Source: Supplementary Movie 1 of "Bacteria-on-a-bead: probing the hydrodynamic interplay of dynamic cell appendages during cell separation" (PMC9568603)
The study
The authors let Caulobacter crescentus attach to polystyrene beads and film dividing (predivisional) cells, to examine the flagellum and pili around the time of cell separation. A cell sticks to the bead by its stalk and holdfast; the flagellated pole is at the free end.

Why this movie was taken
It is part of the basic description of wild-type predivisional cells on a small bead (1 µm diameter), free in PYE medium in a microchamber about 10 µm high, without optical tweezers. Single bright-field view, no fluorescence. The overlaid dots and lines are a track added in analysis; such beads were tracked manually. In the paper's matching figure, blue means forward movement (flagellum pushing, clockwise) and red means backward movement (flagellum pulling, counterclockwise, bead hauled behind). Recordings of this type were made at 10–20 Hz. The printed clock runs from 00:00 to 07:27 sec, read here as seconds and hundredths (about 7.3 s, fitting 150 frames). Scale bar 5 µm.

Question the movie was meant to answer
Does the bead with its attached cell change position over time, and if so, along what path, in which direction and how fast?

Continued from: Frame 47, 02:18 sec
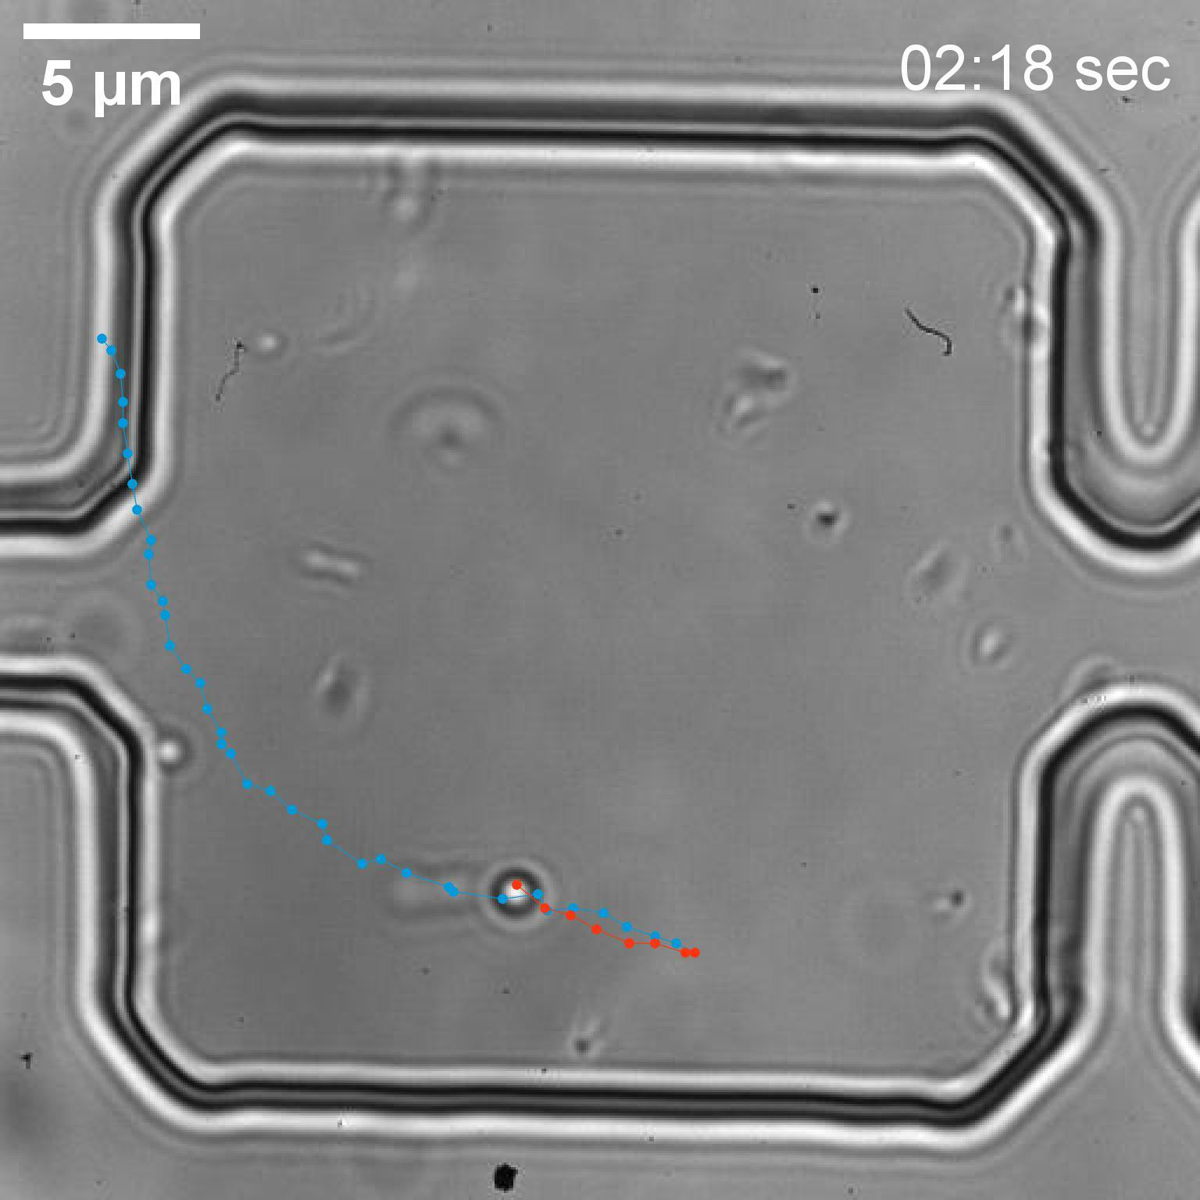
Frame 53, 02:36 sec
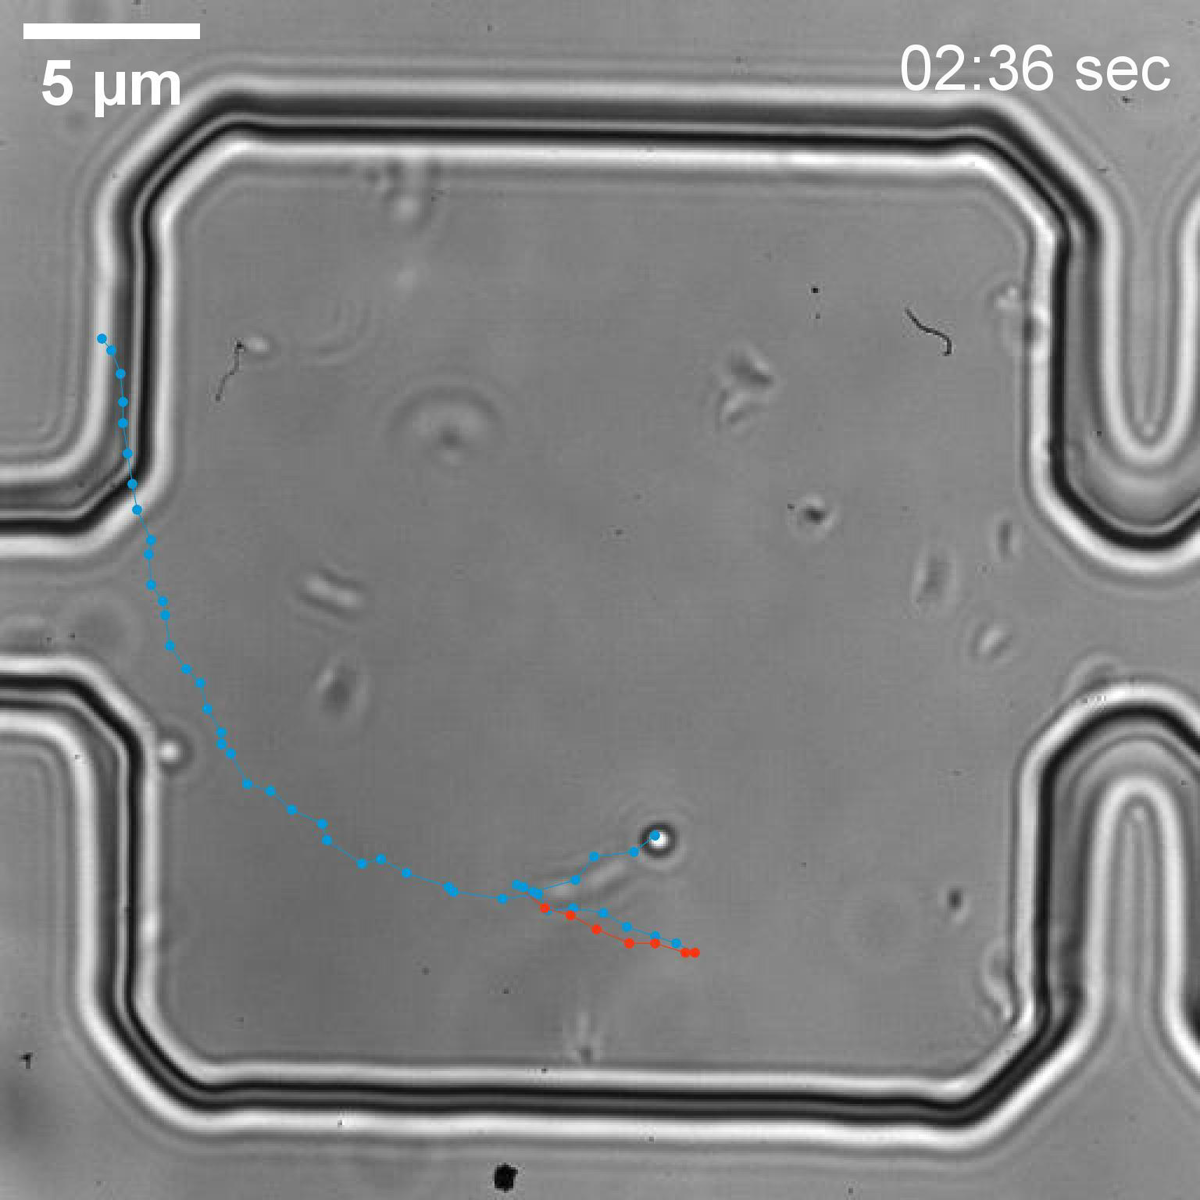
The flagellum has probably switched back from pulling to pushing, this time with a sharp turn. For about 0.1 s the bead creeps only a few tenths of a micrometre, so the slowing in my last note now looks like the start of this switch. It then advances about 4 µm in 0.2 s, roughly 20 µm/s, with a first step of about 1.4 µm. The cell body again trails, as pushing requires and as the authors' forward coding says.

The new path departs about 40° from both the earlier forward run and the backward one. The body swings from lying nearly along the old path to slanting along the new one as the bead sets off, so part of that long first step is probably the bead swinging round with its cell. In free Caulobacter swarmers, backward-to-forward switches cause "flicks" of roughly a right angle [PMC8175578], when thrust buckles the flexible hook joining motor to filament. That is a likely cause here, but the hook cannot be seen. Rotational diffusion should turn this long cell–bead pair less so quickly. The bead's halo also tightens while the walls stay unchanged, so the pair probably changed depth.

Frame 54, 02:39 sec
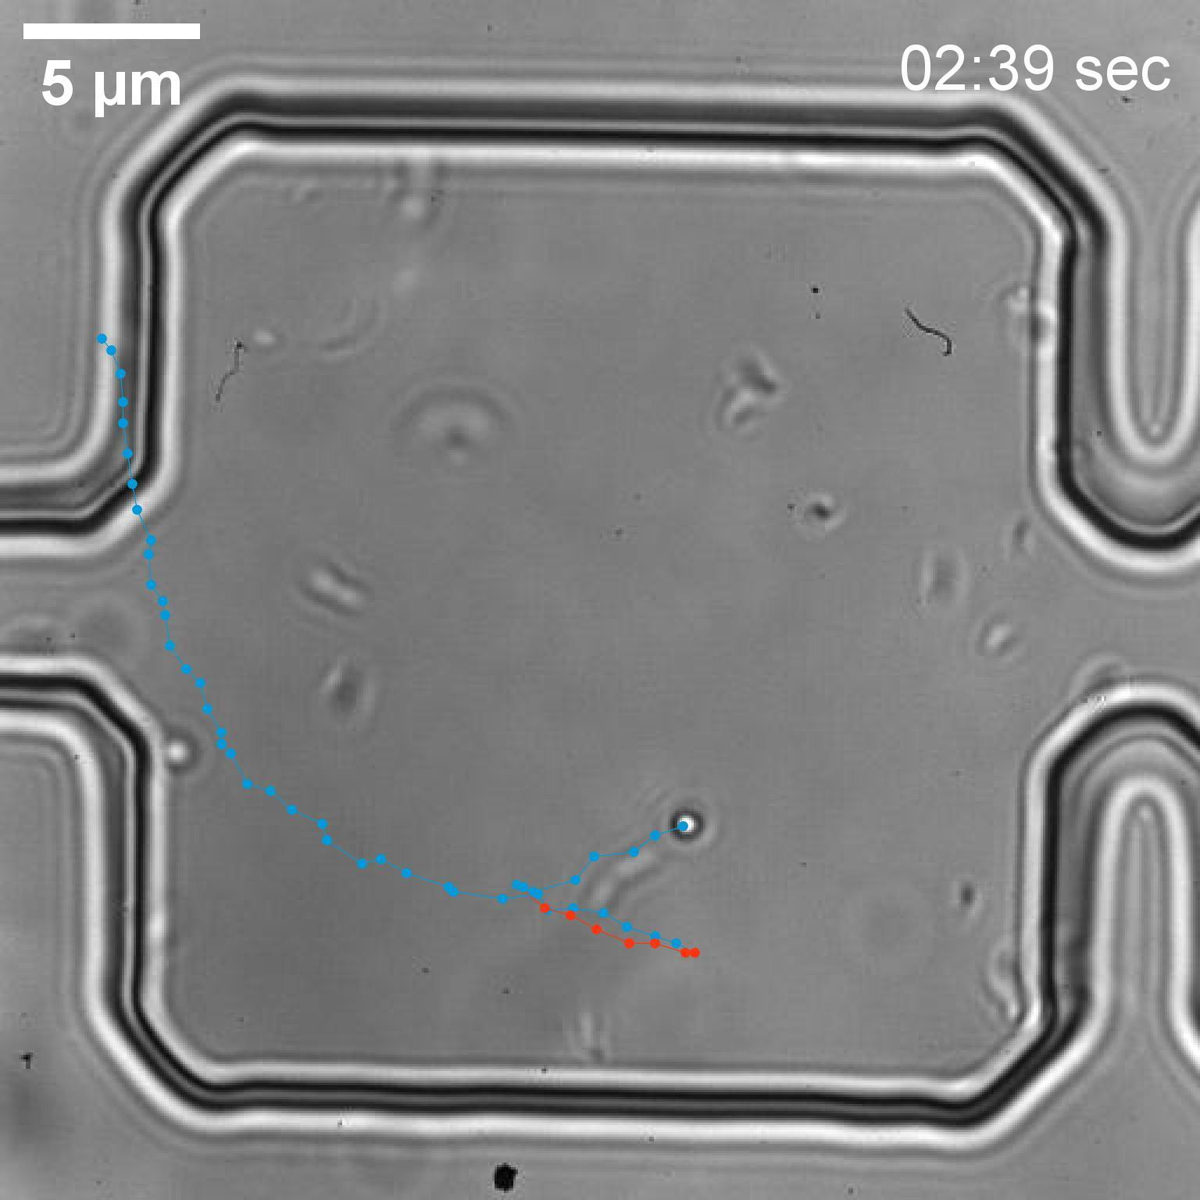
The flagellum probably keeps pushing on the new course. Once the sideways shift shared by the walls and resident cells is removed, the bead advances about 0.7 µm in 0.05 s, or roughly 14 µm/s, near the running average. The cell still trails, so there is no sign of another motor switch.

Its faint body now slants about 20° more steeply than a frame ago, lies to one side of the bead's track, and looks slightly curved. The body may still be realigning after the turn, or swinging around the swimming axis as it counter-rotates against the filament. Caulobacter's crescent shape, maintained by the crescentin protein, could make such rotation look like bending, though defocus could too. Because the body can swing this much within one step of steady travel, part of the swing I linked to the flick may have been ordinary wobble; the changed path remains the stronger evidence.

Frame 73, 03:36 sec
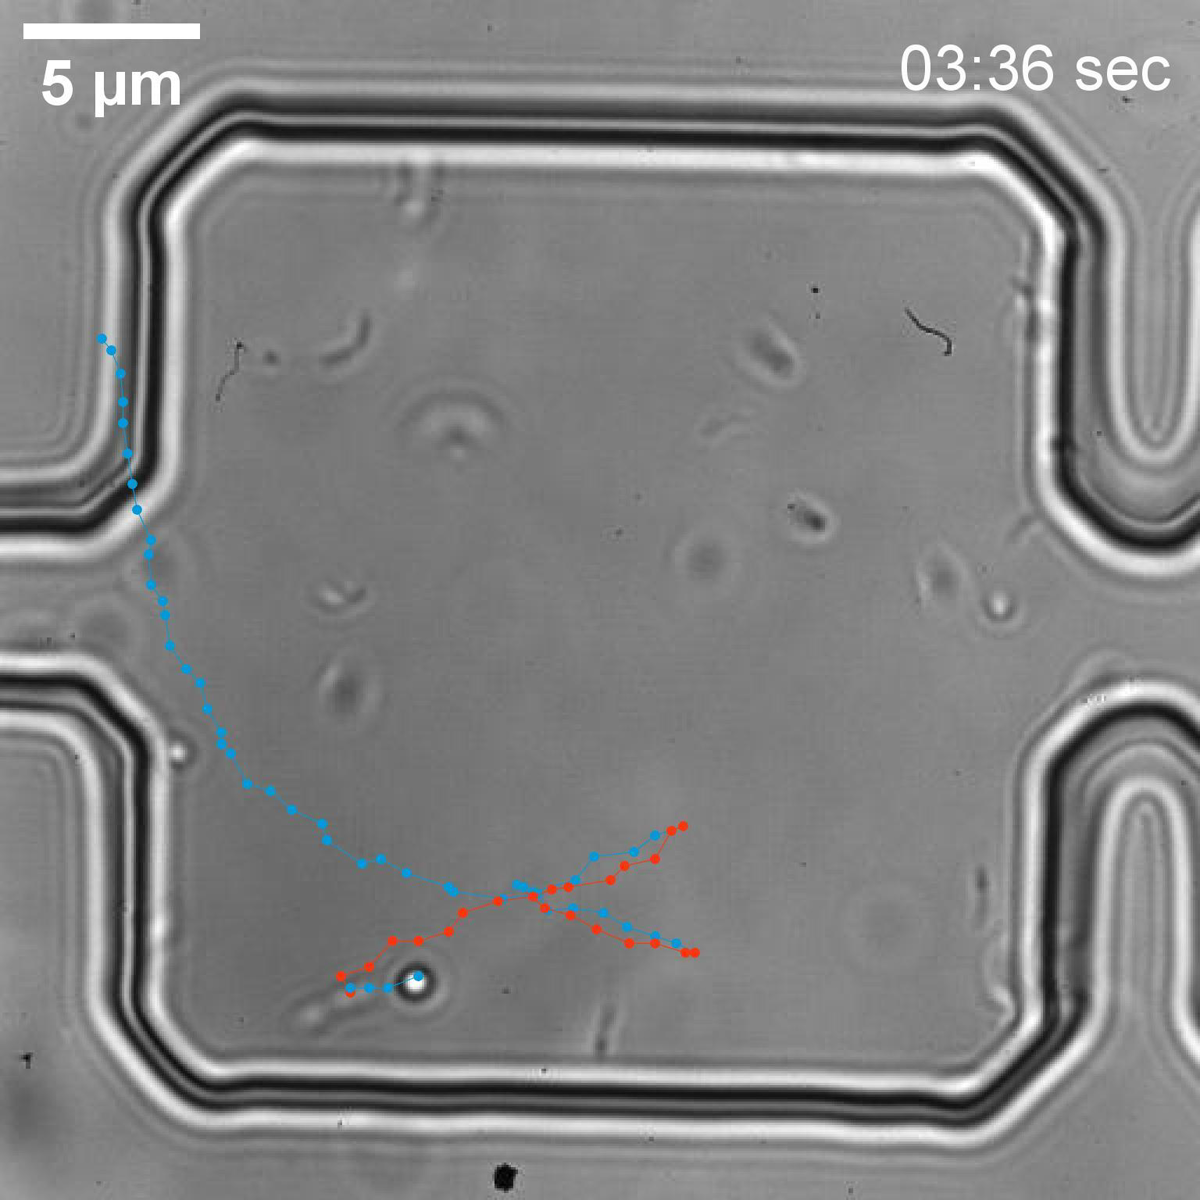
The flagellum probably switched to pulling almost at once, then back to pushing about 0.75 s later. The bead first hauls back close to its last forward run, then continues past the earlier turn into fresh territory, covering about 10.6 µm at roughly 15 µm/s. The cell body leads throughout, as a pulling flagellum requires. Pulling is thus about as fast as pushing, and such opposite runs further exclude steady flow.

Nearer focus, the body now shows two lobes with a narrow gap about 2.5 µm from the bead, probably the division constriction. During the later pull the lobes are kinked there by some 10–25°, and the kink flips side almost every frame. A bent body rolling about its long axis against the turning filament would look like this; 20 Hz imaging cannot give the rate.

The bead then stalls for about 0.1 s, and moves away again with the cell trailing, about 1.7 µm in 0.15 s. At the switch, the cell's free pole lay only 1–2 µm from the chamber wall near its bevelled corner. The unseen filament, typically several micrometres long, may have touched the wall; earlier reversals happened without such closeness, so contact is not needed. The new course departs only about 15° from the backward one, so no large flick yet.

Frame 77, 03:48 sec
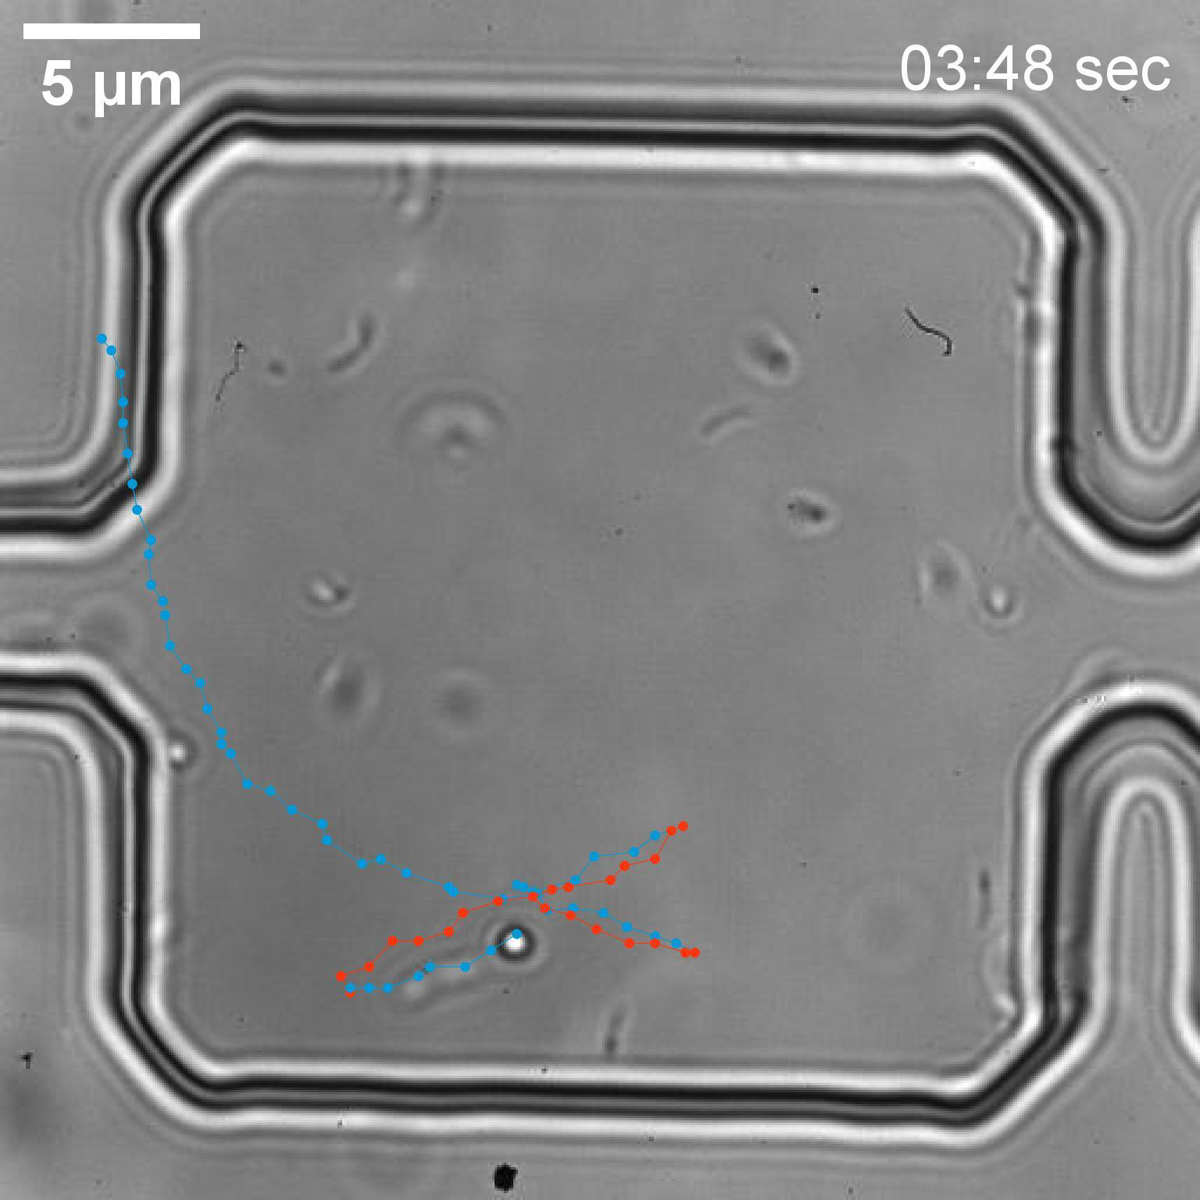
The flagellum probably keeps pushing, and the latest backward-to-forward switch has ended as a near-retrace rather than a flick. The bead and its cell cover about 3 µm in 0.2 s, roughly 15 µm/s, in four even steps of 0.7–0.9 µm. Their course now lies within a few degrees of the last part of the backward run, about 1 µm to one side, so the 15° departure in my last note was probably early wobble. The earlier switch of this type turned the path about 40°, so a large turn does not always follow; perhaps the hook does not always buckle enough to swing the pair.

The cell trails nearly in line with its path, with clearer edges, probably from a change in depth.

A blurred, probably bead-free swimmer crosses at about 45 µm/s, curving through some 65°. Drag near the floor or ceiling could bend its path this way. Resident cells stay put, so flow cannot explain it.

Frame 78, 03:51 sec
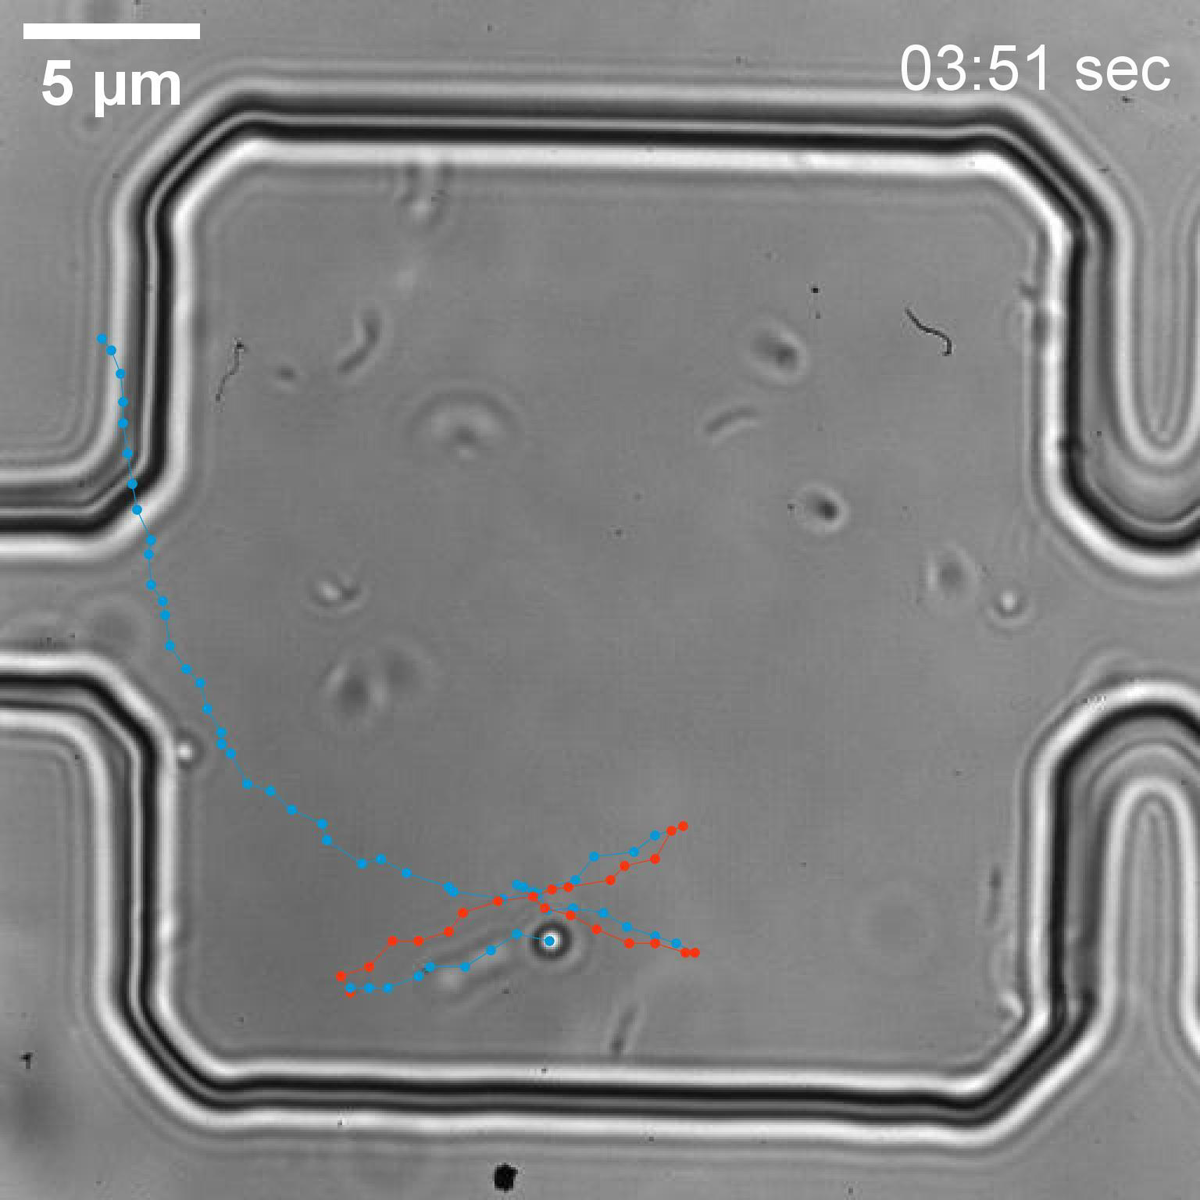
The flagellum probably keeps pushing, with the motor still turning clockwise. After the small sideways shift shared by the walls and resident cells is removed, the bead and its cell advance about 0.7 µm in 0.05 s, or roughly 15 µm/s, matching the run so far. The faint cell body still trails, so there is no sign of another reversal.

This step points about 20° away from the preceding course, while the body keeps nearly its old slant. The pair has therefore probably not turned; body wobble or diffusion could shift a single step this much. The bead's dark ring widens while the walls look much the same, so the pair may also have changed depth.

The blurred swimmer, probably the one in my last note, moves about 2 µm toward a resident cell at roughly 40 µm/s, more than twice the bead's speed and broadly opposite in direction. That again fits independent self-propulsion and heavy bead drag rather than flow.

